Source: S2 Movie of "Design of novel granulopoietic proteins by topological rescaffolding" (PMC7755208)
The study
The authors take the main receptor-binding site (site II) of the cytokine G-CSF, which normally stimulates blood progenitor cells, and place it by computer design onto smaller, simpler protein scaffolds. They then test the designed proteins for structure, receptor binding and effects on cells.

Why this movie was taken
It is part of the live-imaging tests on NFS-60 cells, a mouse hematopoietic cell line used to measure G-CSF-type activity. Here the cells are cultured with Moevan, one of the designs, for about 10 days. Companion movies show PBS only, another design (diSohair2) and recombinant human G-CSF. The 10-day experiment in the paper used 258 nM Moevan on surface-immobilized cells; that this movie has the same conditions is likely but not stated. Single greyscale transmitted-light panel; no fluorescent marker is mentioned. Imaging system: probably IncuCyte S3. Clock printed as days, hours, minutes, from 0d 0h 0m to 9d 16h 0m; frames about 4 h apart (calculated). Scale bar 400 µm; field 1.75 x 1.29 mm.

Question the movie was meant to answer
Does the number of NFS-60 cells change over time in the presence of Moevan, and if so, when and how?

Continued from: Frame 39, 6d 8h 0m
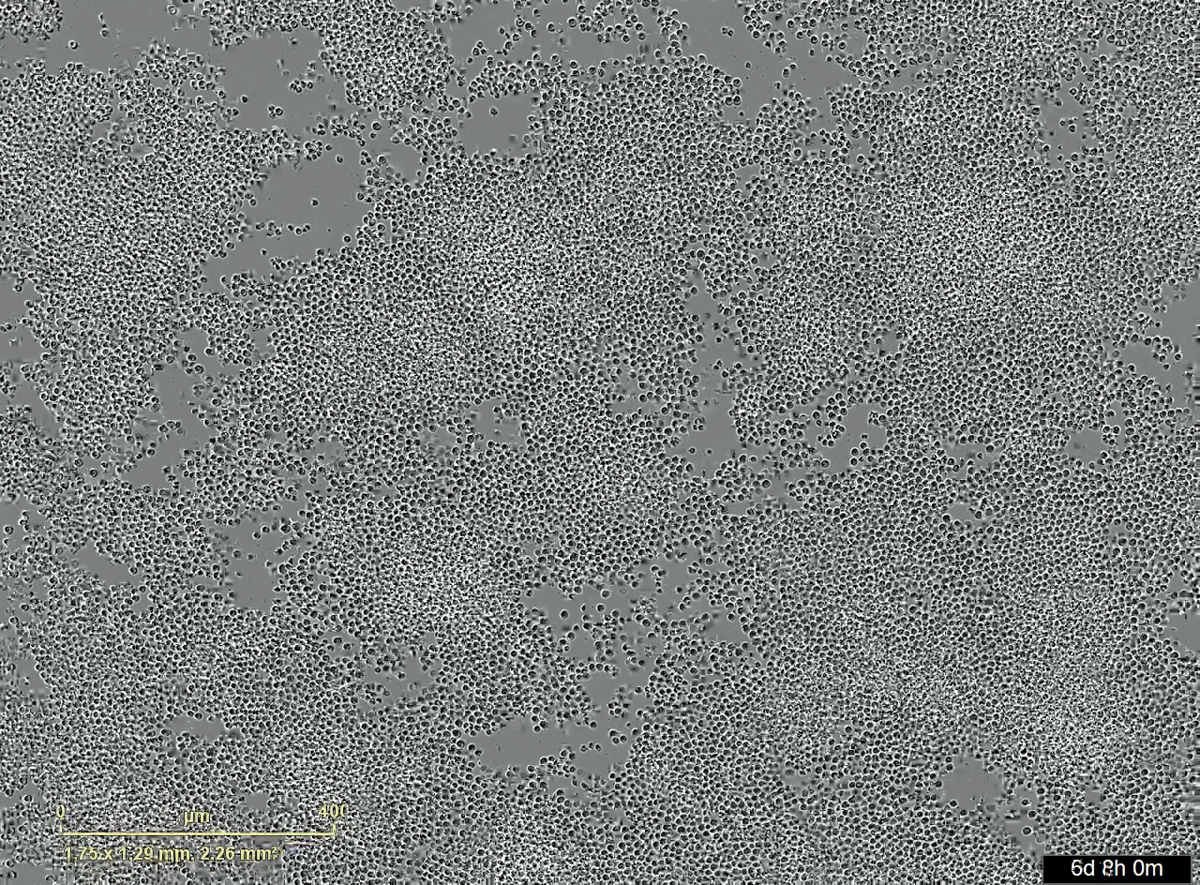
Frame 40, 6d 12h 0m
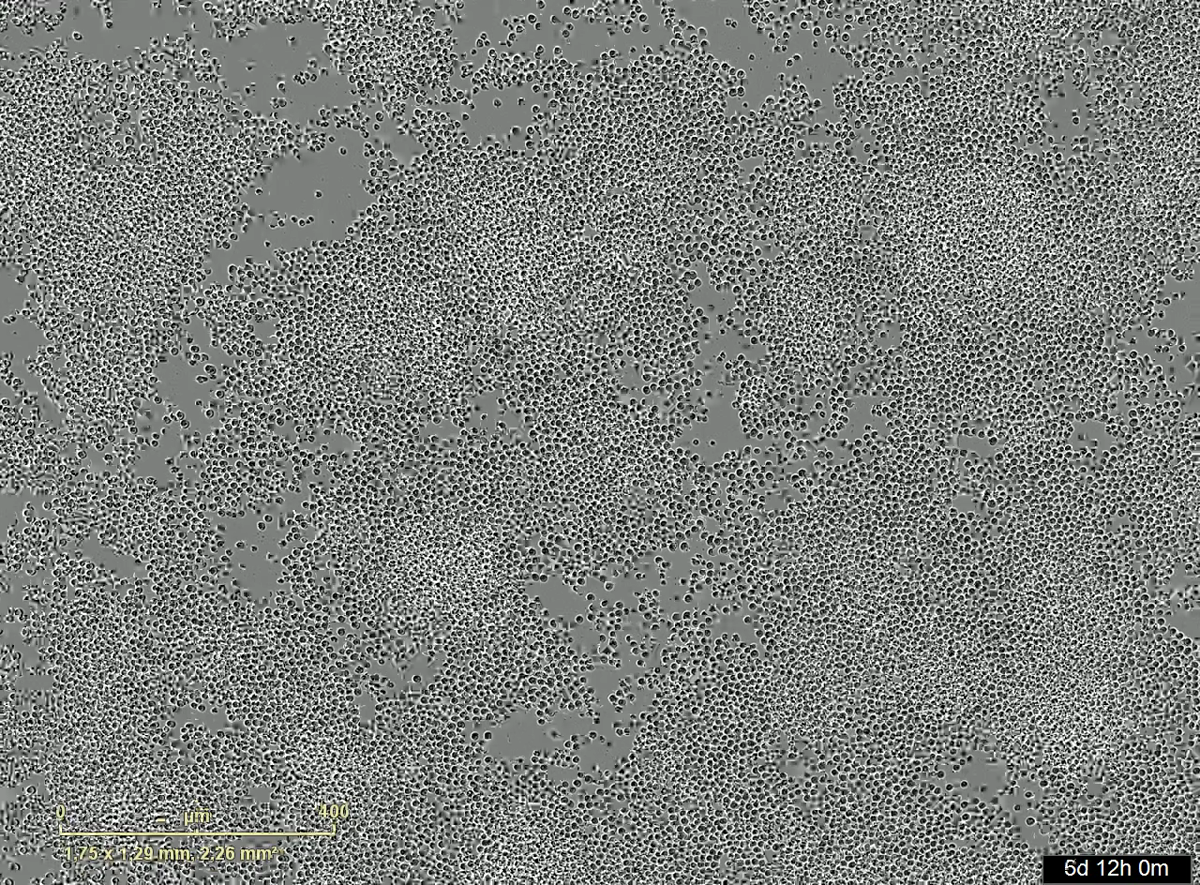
The NFS-60 population shows little net change over these four hours: the layer stays nearly closed, and the open surface shrinks only slightly, from about 7% to 6% of the field. This does not show that division has stopped. The day-5 doubling time of about 45 hours predicts only about 6% more cells, and added cells could be hidden by packing in the crowded cores.

Cells mainly rearrange at the edges of the remaining clearings. Some gaps narrow as cells enter them, while others, including those below the central sheet, change outline or open slightly, and the larger upper-left clearing persists. Such two-way changes within hours fit loosely attached cells being nudged by neighbours, drifting or re-adhering, so not every gap closure need mark new daughters.

The crowded cores remain, perhaps slightly less bright-edged, though focus or compression could explain that. Widespread shrinkage or detachment is not apparent, so survival support, plausibly through Moevan-engaged receptor, still seems adequate.

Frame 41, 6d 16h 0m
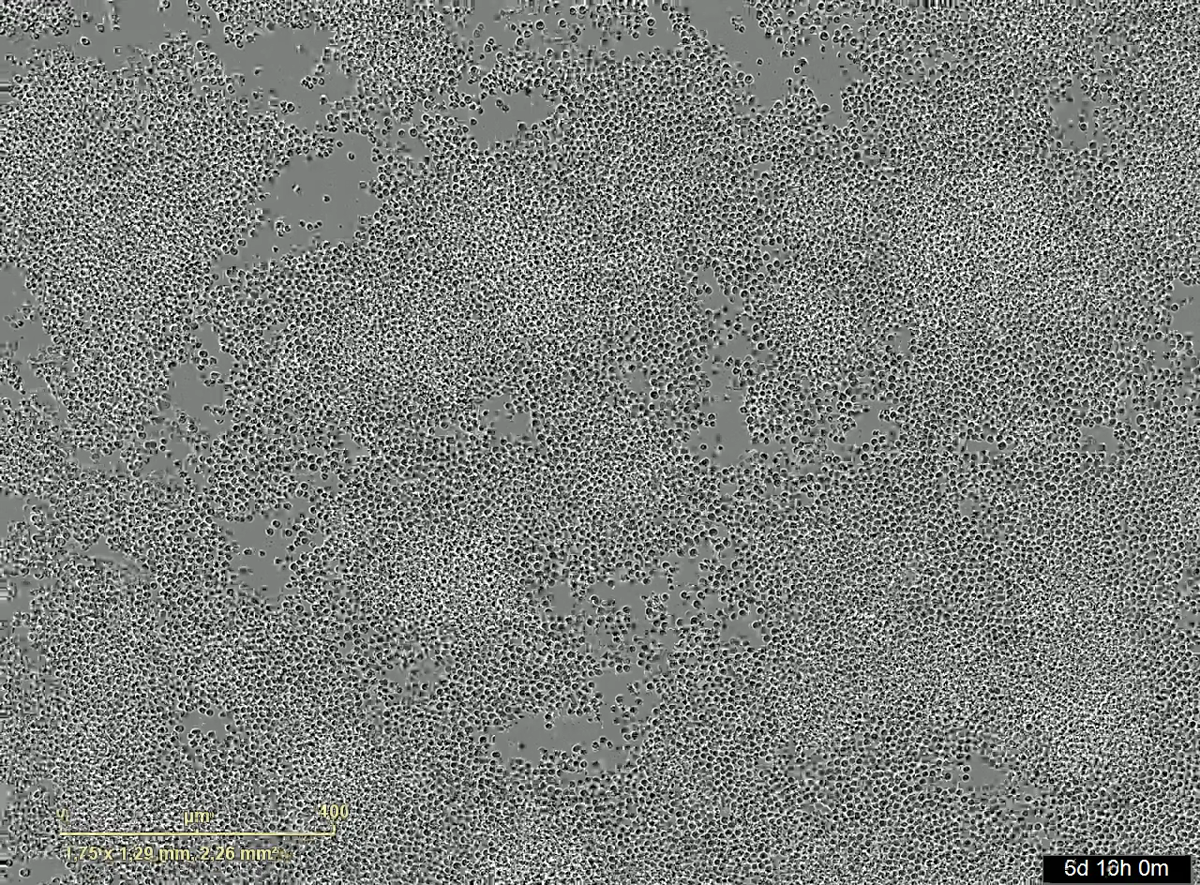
The NFS-60 population resumes visible, modest net filling, so the lack of clear gain in the previous four hours was probably short-term rearrangement rather than the end of growth. Covered area rises by only a few percent by eye. Cells narrow the clearings below the central sheet and at the lower right, and nearly close small gaps in the left-hand layer, while the large upper-left clearing persists. A small opening within the central sheet also remains, so local filling is uneven.

Tightly packed, bright-edged cells now occupy a broader, more continuous part of the central sheet, which fits daughters accumulating where little surface is left, although compression and focus affect this texture. Covered area therefore increasingly understates cell number. Widespread shrinkage or detachment is still not apparent, so survival support, plausibly from Moevan-engaged receptor, seems to hold even at this density; four hours is too short to estimate a division rate.

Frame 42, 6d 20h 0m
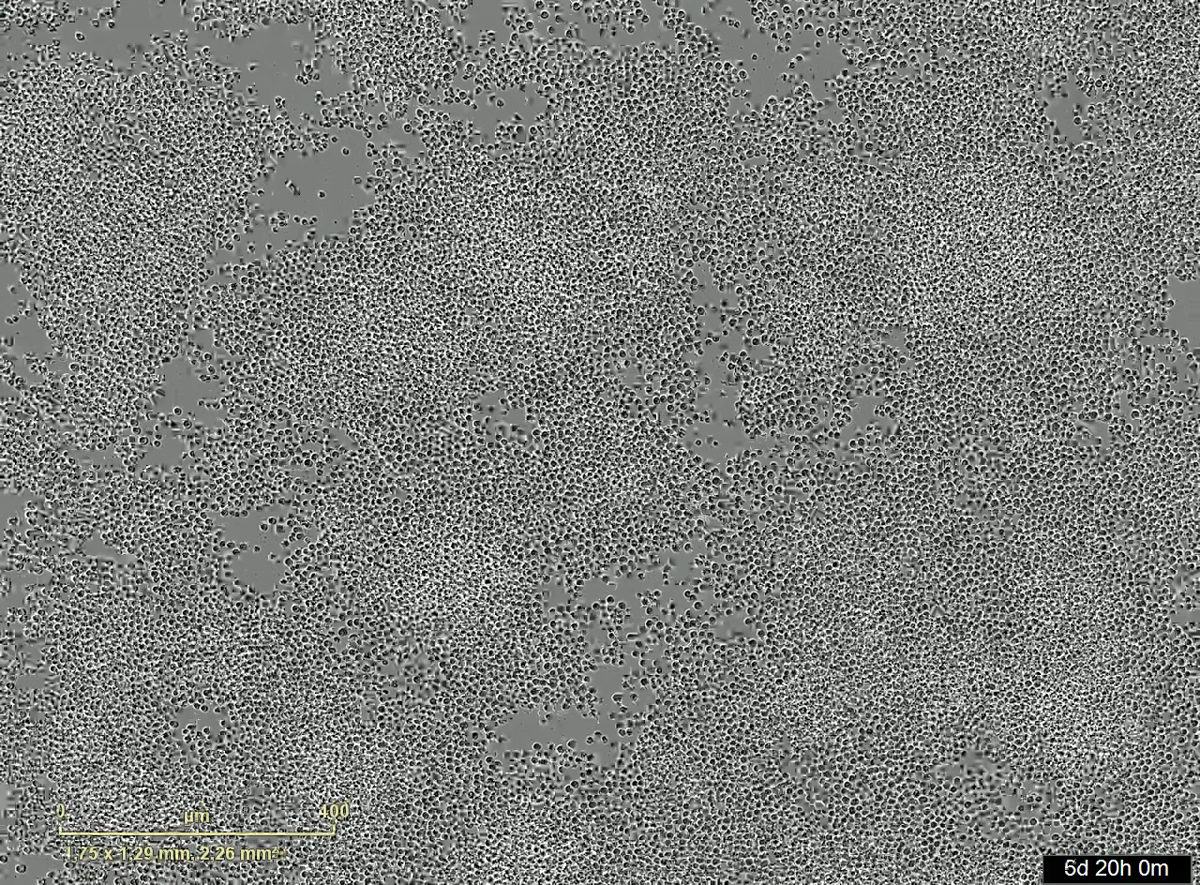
The NFS-60 layer shows no net change over these four hours: cells close and reopen almost equal amounts of surface, and open space stays at about 4–5% of the field. Cells partly fill small gaps, including one beside the central packed region and another at the lower right. The larger clearings keep nearly the same outlines, and a few spaces on the left stay open or widen slightly. This fits loosely attached cells being nudged into and out of gaps, with some new daughters possibly among them. Filling therefore proceeds unevenly from one four-hour step to the next.

A plateau cannot be inferred from one pause: the day-5 doubling time of about 45 hours would add only about 6% more cells, which packed regions could absorb without covering more surface. Cells at the clearing edges, where they can be resolved, remain mostly round and intact, with no wave of shrinkage. Survival support, plausibly through Moevan-engaged receptor, therefore appears to continue, but the division rate is now hard to read from area.

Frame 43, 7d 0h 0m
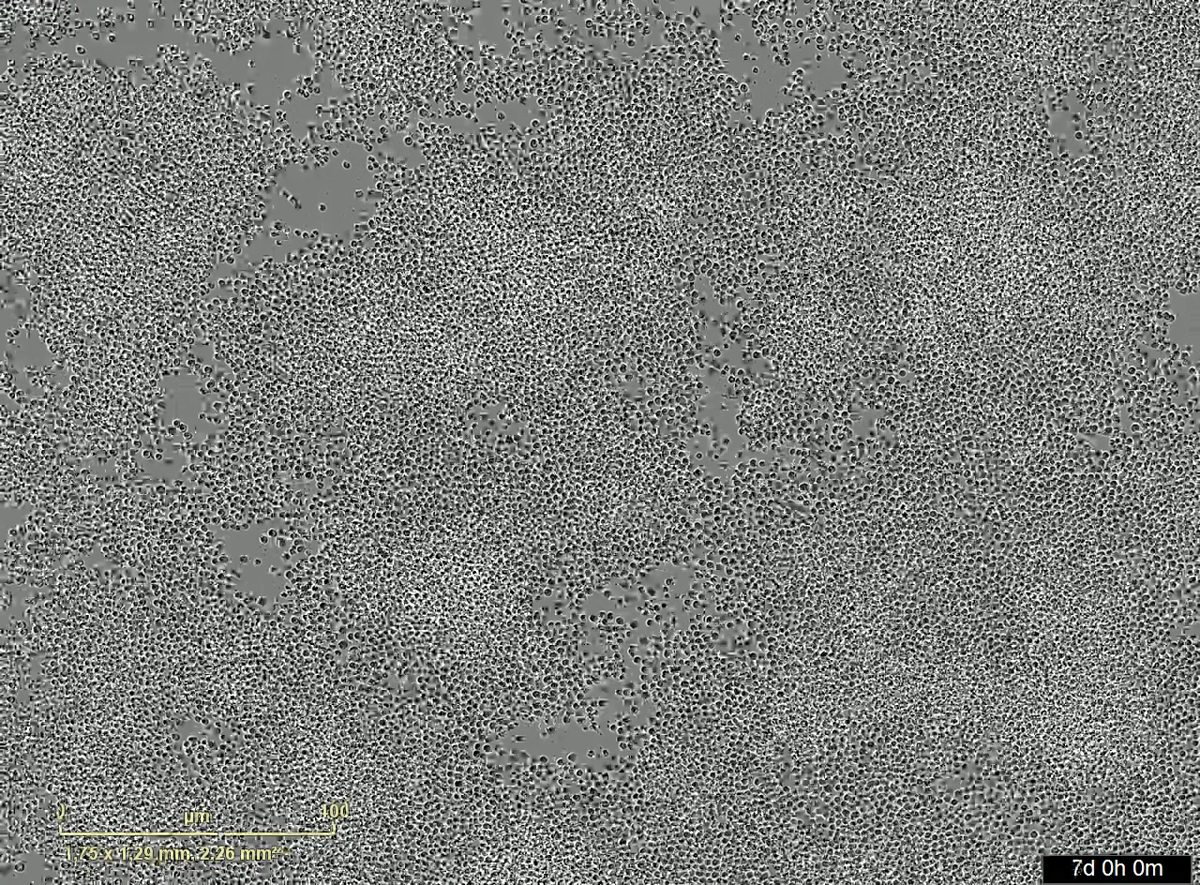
The NFS-60 layer closes further, with most clearings losing ground to cells and few gaining it. Cells partly fill the small opening in the central sheet and the one to the right of the central channel, and they narrow the channel itself and several gaps on the left and at the lower right. Smearing makes the exact outlines of the smallest openings uncertain. The gap at the top right of centre stays open or widens slightly, so reshuffling continues. Covered area rises by only about one percent of the field, but that is about a quarter of the space still open, and losses at many separate sites fit net addition of cells better than drift alone.

Daughters are probably being pushed into the last free spaces while others pack more tightly within the sheets, where bright-edged texture remains widespread. Cells resolved at the clearing edges are still mostly round, with no wave of shrinkage or detachment. Survival support, plausibly through Moevan-engaged receptor, thus appears to persist at one week, but area still cannot give a division rate.

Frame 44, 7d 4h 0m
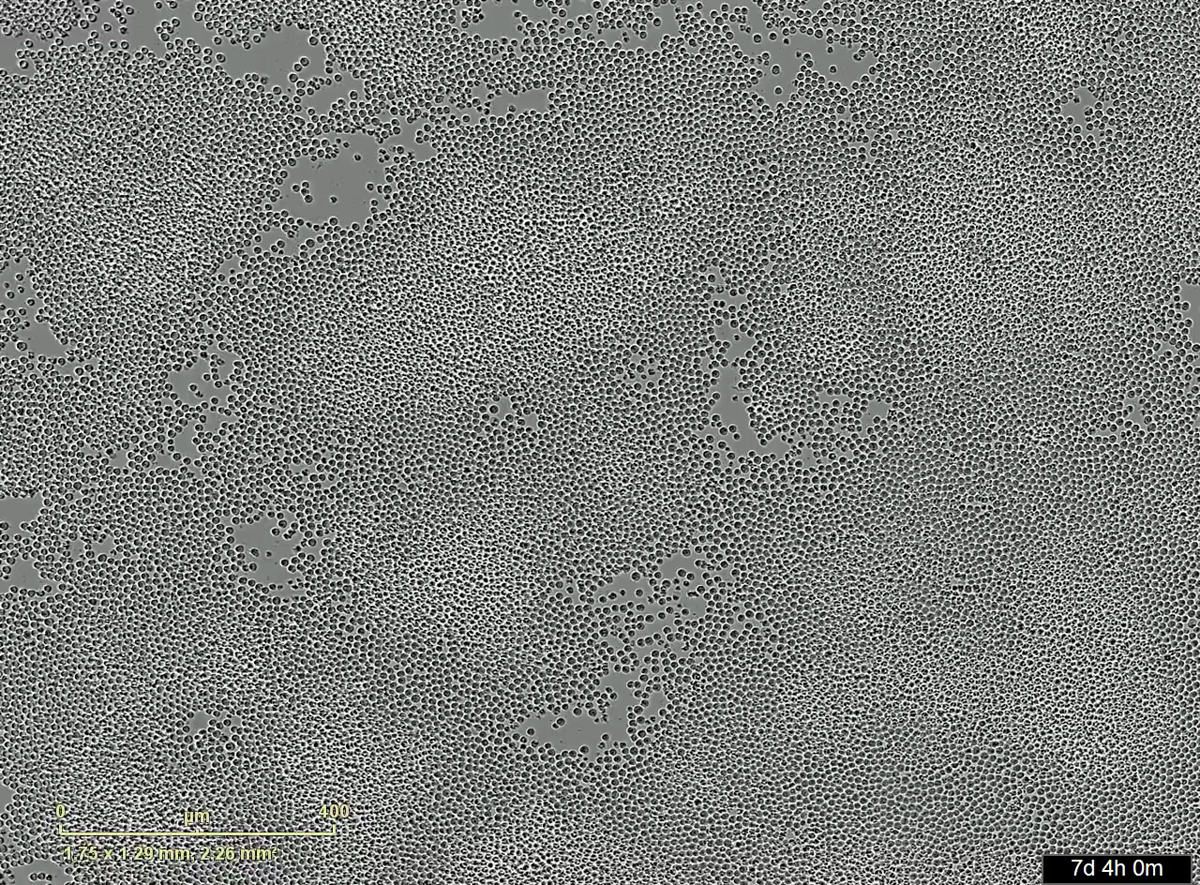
The NFS-60 layer closes a little further: cells narrow the channels and small openings, and open surface falls from about 3% to 2% of the field, while the main clearings persist and their edges reshuffle. Some of this closure may have built up unseen under earlier smearing. Because smearing is much lower here, individual cells can be judged again: nearly all are round, smooth-edged and similar in size, with few shrunken bodies or fragments. This strengthens the case that most of the population is intact after a week, although shape alone does not prove viability.

Much of the layer is a regular, almost honeycomb-like sheet, as expected when round, weakly attached cells are pressed together by accumulating daughters. Closer spacing in the bright-edged zones supports local crowding, but piling up remains unproven. The field now holds roughly 17,000–20,000 cells, only about a quarter more than at the last sharp view at 5d 20h. The day-5 pace would have added over 60%, so either division has slowed, more cells are lost, or many new cells lie out of the visible plane.

Small openings in and to the right of the central sheet remain. Moevan-supported survival remains plausible, while the current division rate is unresolved.

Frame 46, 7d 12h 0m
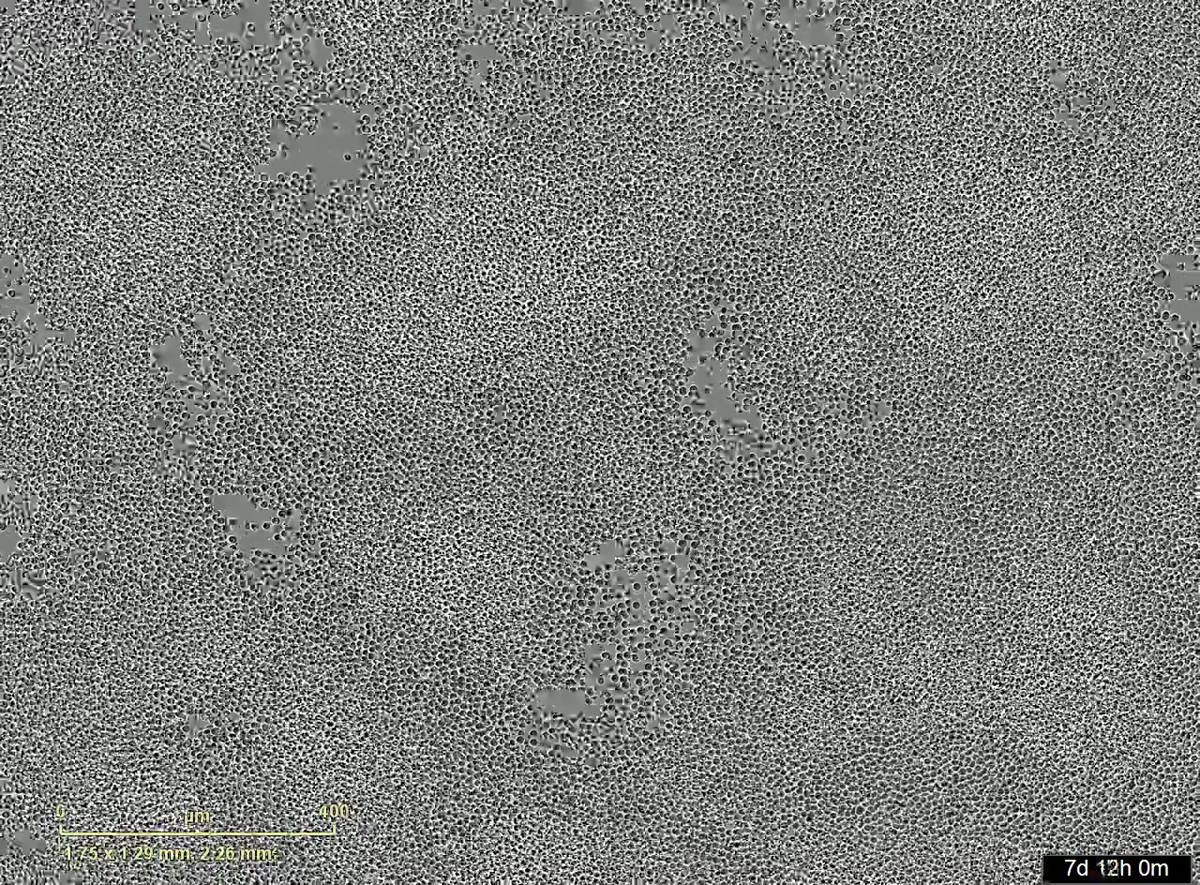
The NFS-60 layer closes further over these eight hours, with cells taking open surface at several separate sites, mostly in the second half. The clearing below the central sheet loses much of its width, the side branch of the central channel nearly fills, and the narrow extension below the upper-left clearing largely disappears. The whole layout shifts together, most likely by stage offset, which also carries some open surface out of view at the top, but open space shrinks within the shared area too. Smearing has returned, so closure of the smallest openings is uncertain.

The cell pattern looks finer and less orderly almost everywhere, but smearing alone can produce this, so it cannot be read as tighter packing, stacking or death. Daughters entering the last gaps remain the simplest explanation for the closure. Cells at clearing edges stay mostly round, with no broad detachment. Survival support, plausibly through Moevan-engaged receptor, therefore seems to persist, but scattered deaths would be hidden and the division rate remains unresolved.

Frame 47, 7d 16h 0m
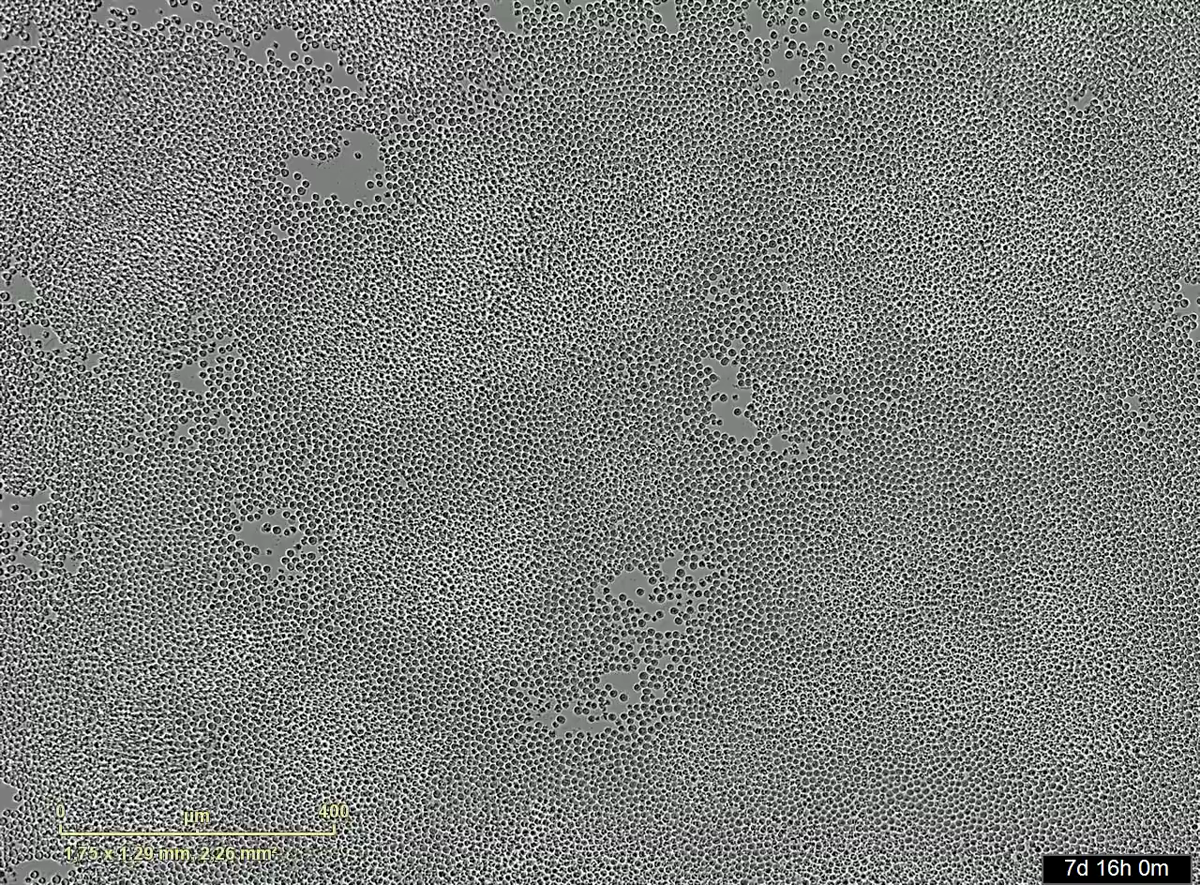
The NFS-60 layer is a little more closed, with open surface now below 1% of the field, although some of the difference from four hours earlier may only be smearing lifting. The main clearings persist and their cells reshuffle along the edges, with the upper-left clearing slightly smaller. Cells around the clearings are round, smooth-edged and regularly packed, with few shrunken bodies or fragments, so most of the population appears intact and there is no wave of death. Compared with the last sharp view at 7d 4h, cells have taken over half of the open surface, but the number visible has risen by only a few percent.

Honeycomb-like sheets lie beside the clearings, and small gaps persist near the central channel and below the upper-left clearing. Crowding is regional. In the left-hand and upper central sheets, cells are smaller, closely spaced and harder to separate, probably because accumulating daughters squeeze or tilt one another out of a single plane, although focus may contribute. Division can continue there without covering new surface. Moevan-supported survival remains plausible, but the current division rate is unresolved.

